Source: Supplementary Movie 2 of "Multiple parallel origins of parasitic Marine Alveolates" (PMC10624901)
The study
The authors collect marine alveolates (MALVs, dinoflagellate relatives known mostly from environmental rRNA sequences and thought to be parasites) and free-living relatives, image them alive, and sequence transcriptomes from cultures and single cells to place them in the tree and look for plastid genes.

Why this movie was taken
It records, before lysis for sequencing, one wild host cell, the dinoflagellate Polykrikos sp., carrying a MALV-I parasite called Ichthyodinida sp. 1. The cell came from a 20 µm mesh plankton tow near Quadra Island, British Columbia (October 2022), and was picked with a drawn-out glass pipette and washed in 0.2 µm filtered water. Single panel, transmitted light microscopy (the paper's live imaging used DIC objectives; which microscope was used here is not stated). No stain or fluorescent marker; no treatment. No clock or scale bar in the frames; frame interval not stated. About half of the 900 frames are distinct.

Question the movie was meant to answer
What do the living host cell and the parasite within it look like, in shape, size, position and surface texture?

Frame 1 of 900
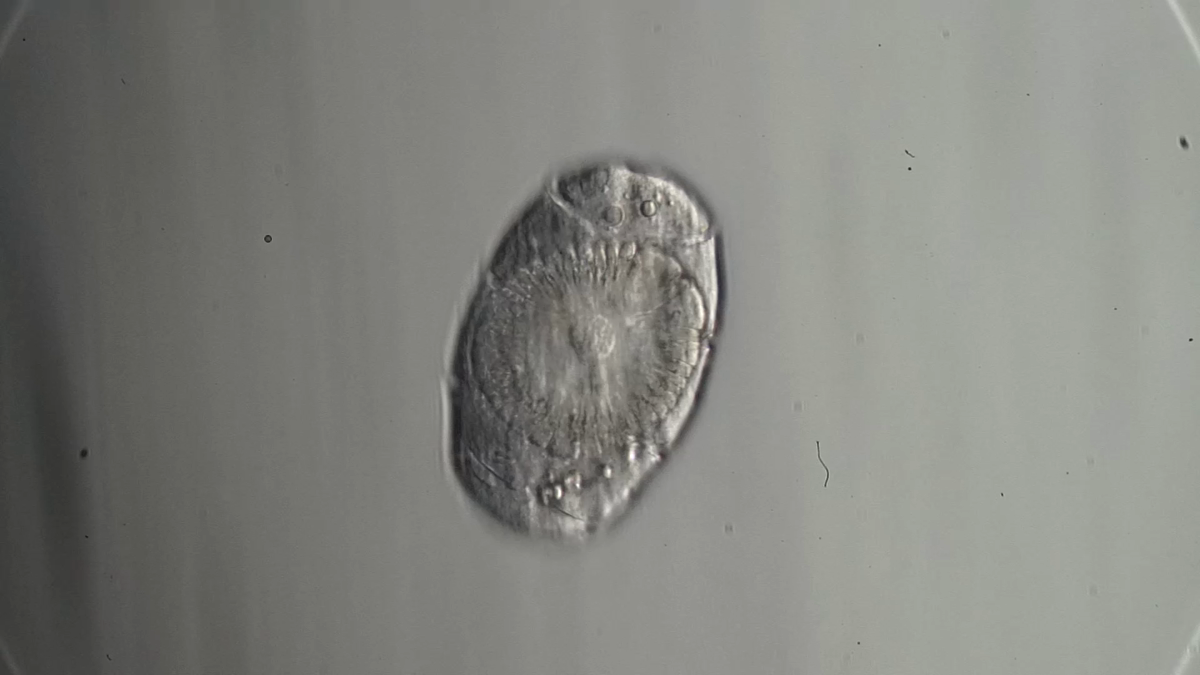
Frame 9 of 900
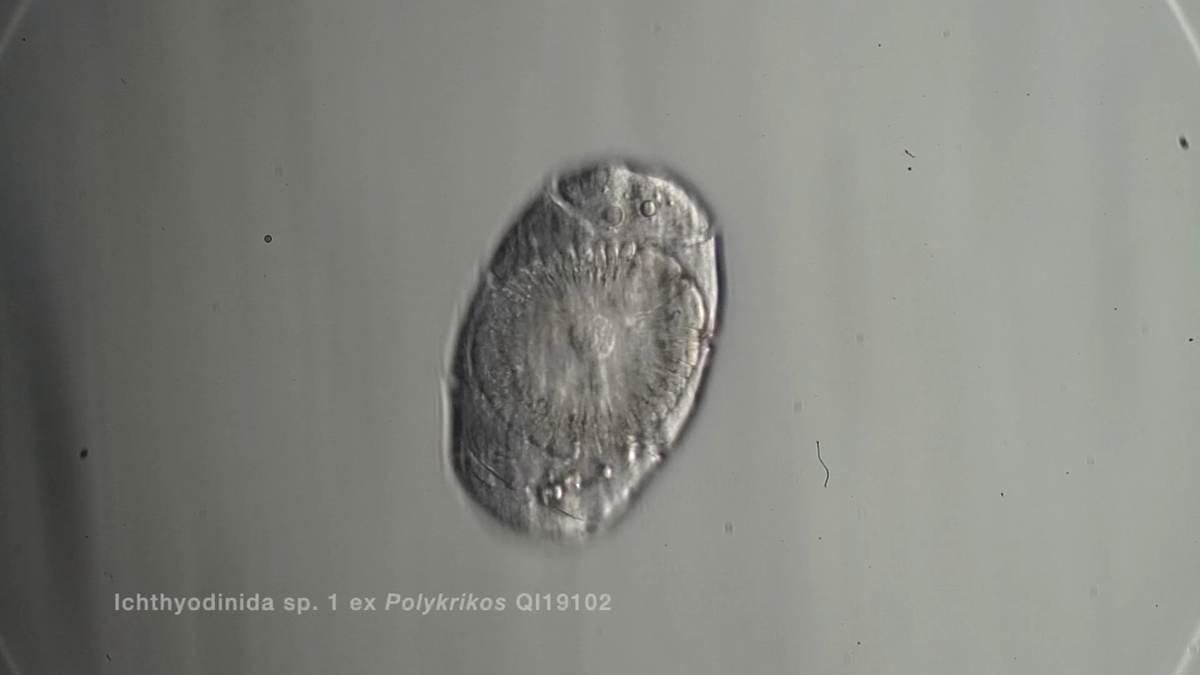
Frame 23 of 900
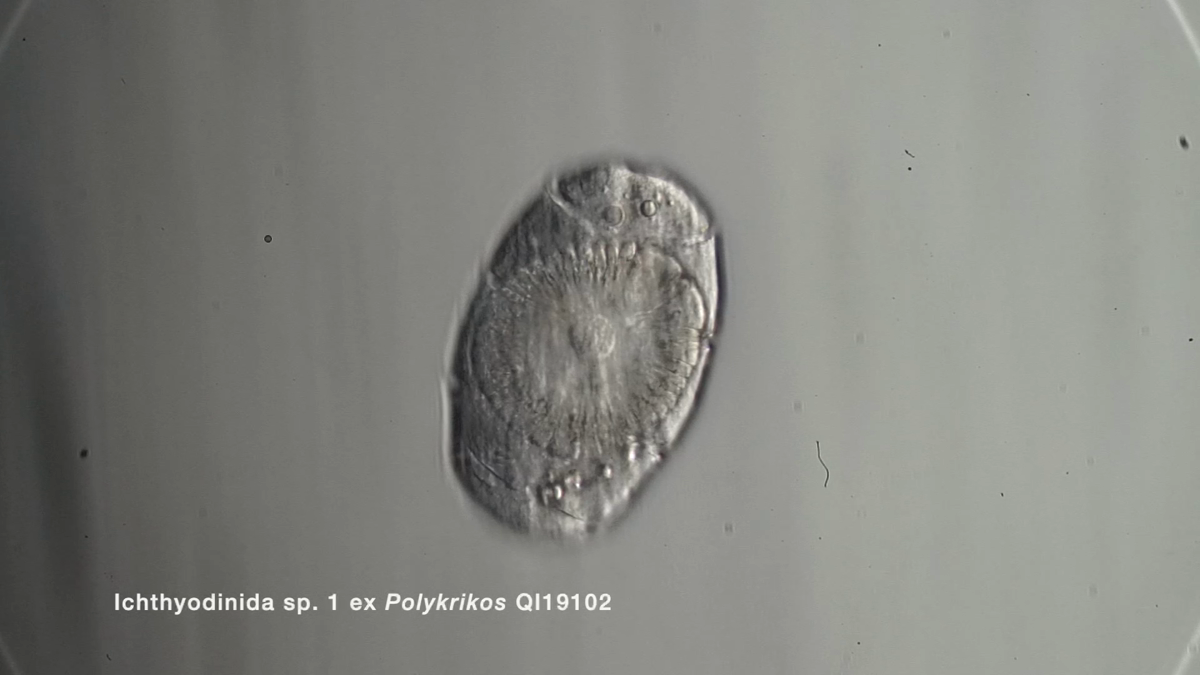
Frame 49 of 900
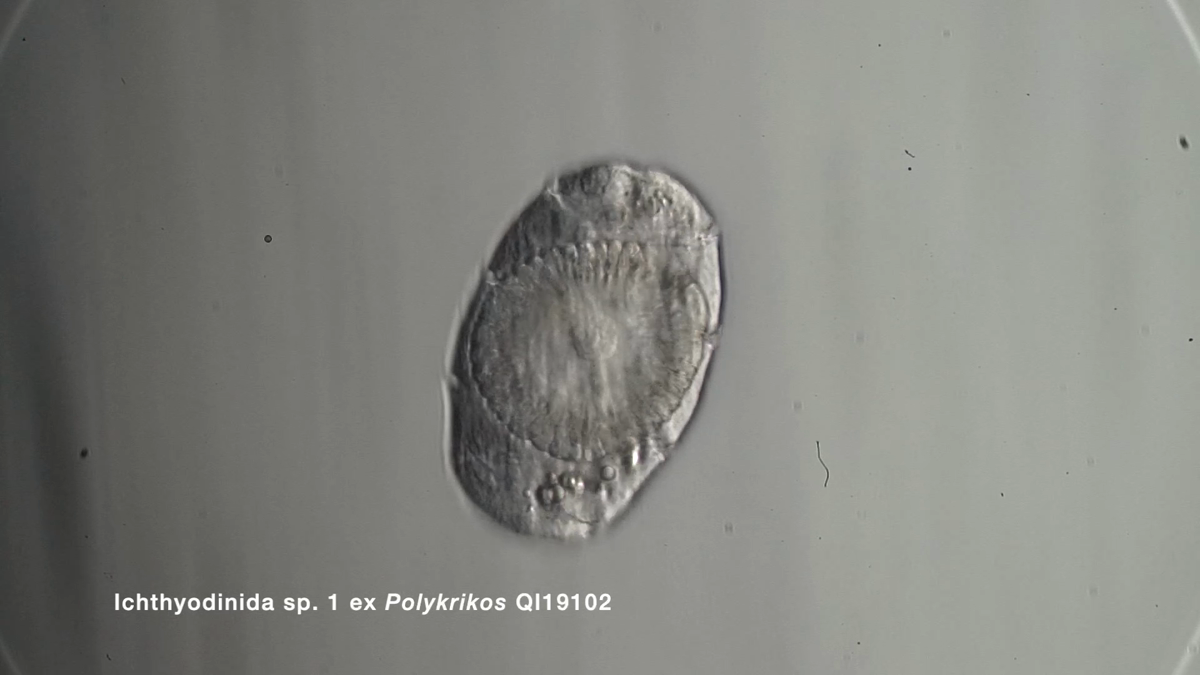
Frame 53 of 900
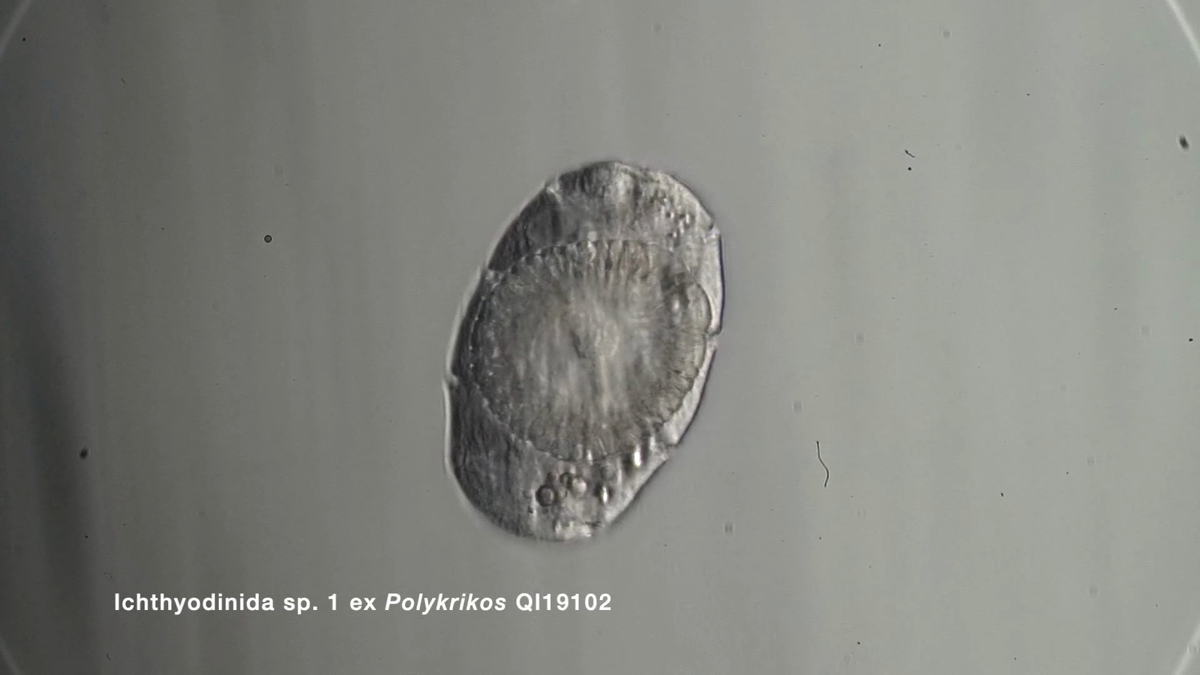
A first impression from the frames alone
The parasite's periphery is built of close-set, club-tipped radial lobes that continue inward as striations. Seen: at several depths the margin is a nearly complete scalloped ring. Many lobes have rounded tips that narrow into inward striations, and they return to the same places each time focus revisits a level. Inference: these are stable deep folds or finger-like columns, not a focal artefact or a transient contraction. They could enlarge the absorptive surface of a parasite feeding from inside a vacuole, be a layer of elongated peripheral organelles under a smooth surface, or be pre-patterned cytoplasm for later spore formation. The background does not predict this architecture, and I do not know a matching live description for this lineage.

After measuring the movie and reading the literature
Known radial grooves edge parasite inside host cell
In the one infected plankton cell filmed, part of the parasite's edge carries fixed, evenly spaced rounded lobes, which the paper already describes as the inward-running grooves typical of mature feeding stages in its group.

Two tests would settle the interpretation and neither can be run here: electron microscopy or a membrane label to show whether membrane lines the clefts, and a second infected cell of the same species. Everything below concerns one parasite in one Polykrikos, seen through a repeated focus series.

The lobes themselves are real. Enlarged frames show close-set, round-tipped lobes along the top and smaller scallops at lower left. In the top sector all 230 of 230 mid-depth frames have a period near 17 px, with about twice the amplitude of adjacent host cytoplasm, which has a different period in all 230; in deep planes the pattern is lost, 0 of 70. When focus returns to a level, the margin profile matches at r=0.96 with almost no shift in 4 of 4 pairs. Noise or a passing contraction would not do this. Using the paper's stated size, the pitch is roughly 5.7 um (inference).

The first reader's wording goes too far. Only 1 of 5 sectors has regularity clearly distinct from host. Lower-left scallops are visible, but host texture there has the same amplitude; the upper right is smooth, and the bottom and right have no stable lobe period. Inward continuation beats a shuffled control in only 18, 53, 12, 3, 29 and 11 of 90 frames at successive depths from 0.87 to 0.60 of the radius; it is clearest in the frame-1 plane. DIC-like contrast favours top and bottom edges, and host shows the same directional bias. A weak 16-17 px period also appears in the parasite's core, so period alone is not diagnostic. A thin smooth line crosses the lobe tips at frames 281 and 619.

The source paper already names the structure. For this cell and movie it reports a central nucleus and 'centripetal grooves on a cuticular disc', a common trait of mature MALV-I trophonts; Fig. 2c shows it. The other figures and supplements examined add no image of this cell. The lobes are most simply the ridges between those grooves, at about 80%.

Of two other MALV-I movies, species 3 shows ridges and species 2 shows no lobed ring. They are different species and do not test whether the feature is general in species 1.

Seen: a fixed, partly regular scalloped edge. Untested: membrane in the clefts, absorption, and any link to spore formation. What is left as new is an approximate pitch in one sector of one cell.

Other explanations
1. Radial columns or elongated organelles under a smooth surface (about 8%). For: smooth line over lobe tips at frames 281/619. Against: scalloped outline at frame 165; grooves reported as a group trait. Not excluded without electron microscopy.
2. Optical effect of focus or DIC shear (about 5%; more likely as a contributor to the striations than as the cause of the lobes). For: lobes are measurable mainly where edges cross the shear, and host shows the same directional bias; bottom-left host has similar amplitude. Against: top lobes have twice the host amplitude and a different period; exact recurrence.
3. Early sporogenic furrows (about 2%). Against: authors report one central nucleus; no division seen. Not testable without time-lapse to spore release.
4. Transient contraction (about 1%). Against: unchanged position at 4 of 4 refocused levels, though elapsed time is unknown.
Other or unresolved: about 4%.

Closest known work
Nearest opened: PMC10624901 (the source; matched passages and one long section): same cell, same movie, grooves reported and illustrated. Left as new: only the approximate 5.7 um pitch in one 75-degree sector of one cell and its recurrence on refocusing.
PMC10464665 (opened at matched words): Syndiniales diversity by 18S; cites the Euduboscquella costata description; no groove description in those passages.
Yoo et al. (source reference 21) and reference 22 (E. melo, E. nucleocola): not found and not read; known here only through the source paper, which says grooves occur in dinoflagellate-infecting Euduboscquella and can distinguish species.

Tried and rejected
Lobe periodicity outside the top sector: not separable from host (bottom-left), or no stable lobe period (bottom, right, upper right). A whole-perimeter lobe total was dropped because only one sector is regular. Peak-count spacing varies with threshold (SD 2-5 px at the top), so the spectral period is used. Inward continuation against shuffled sectors failed in most frames at most depths. Gradient-orientation test was uninformative: host shows the same sector pattern. Eight literature searches found no open Euduboscquella groove description.

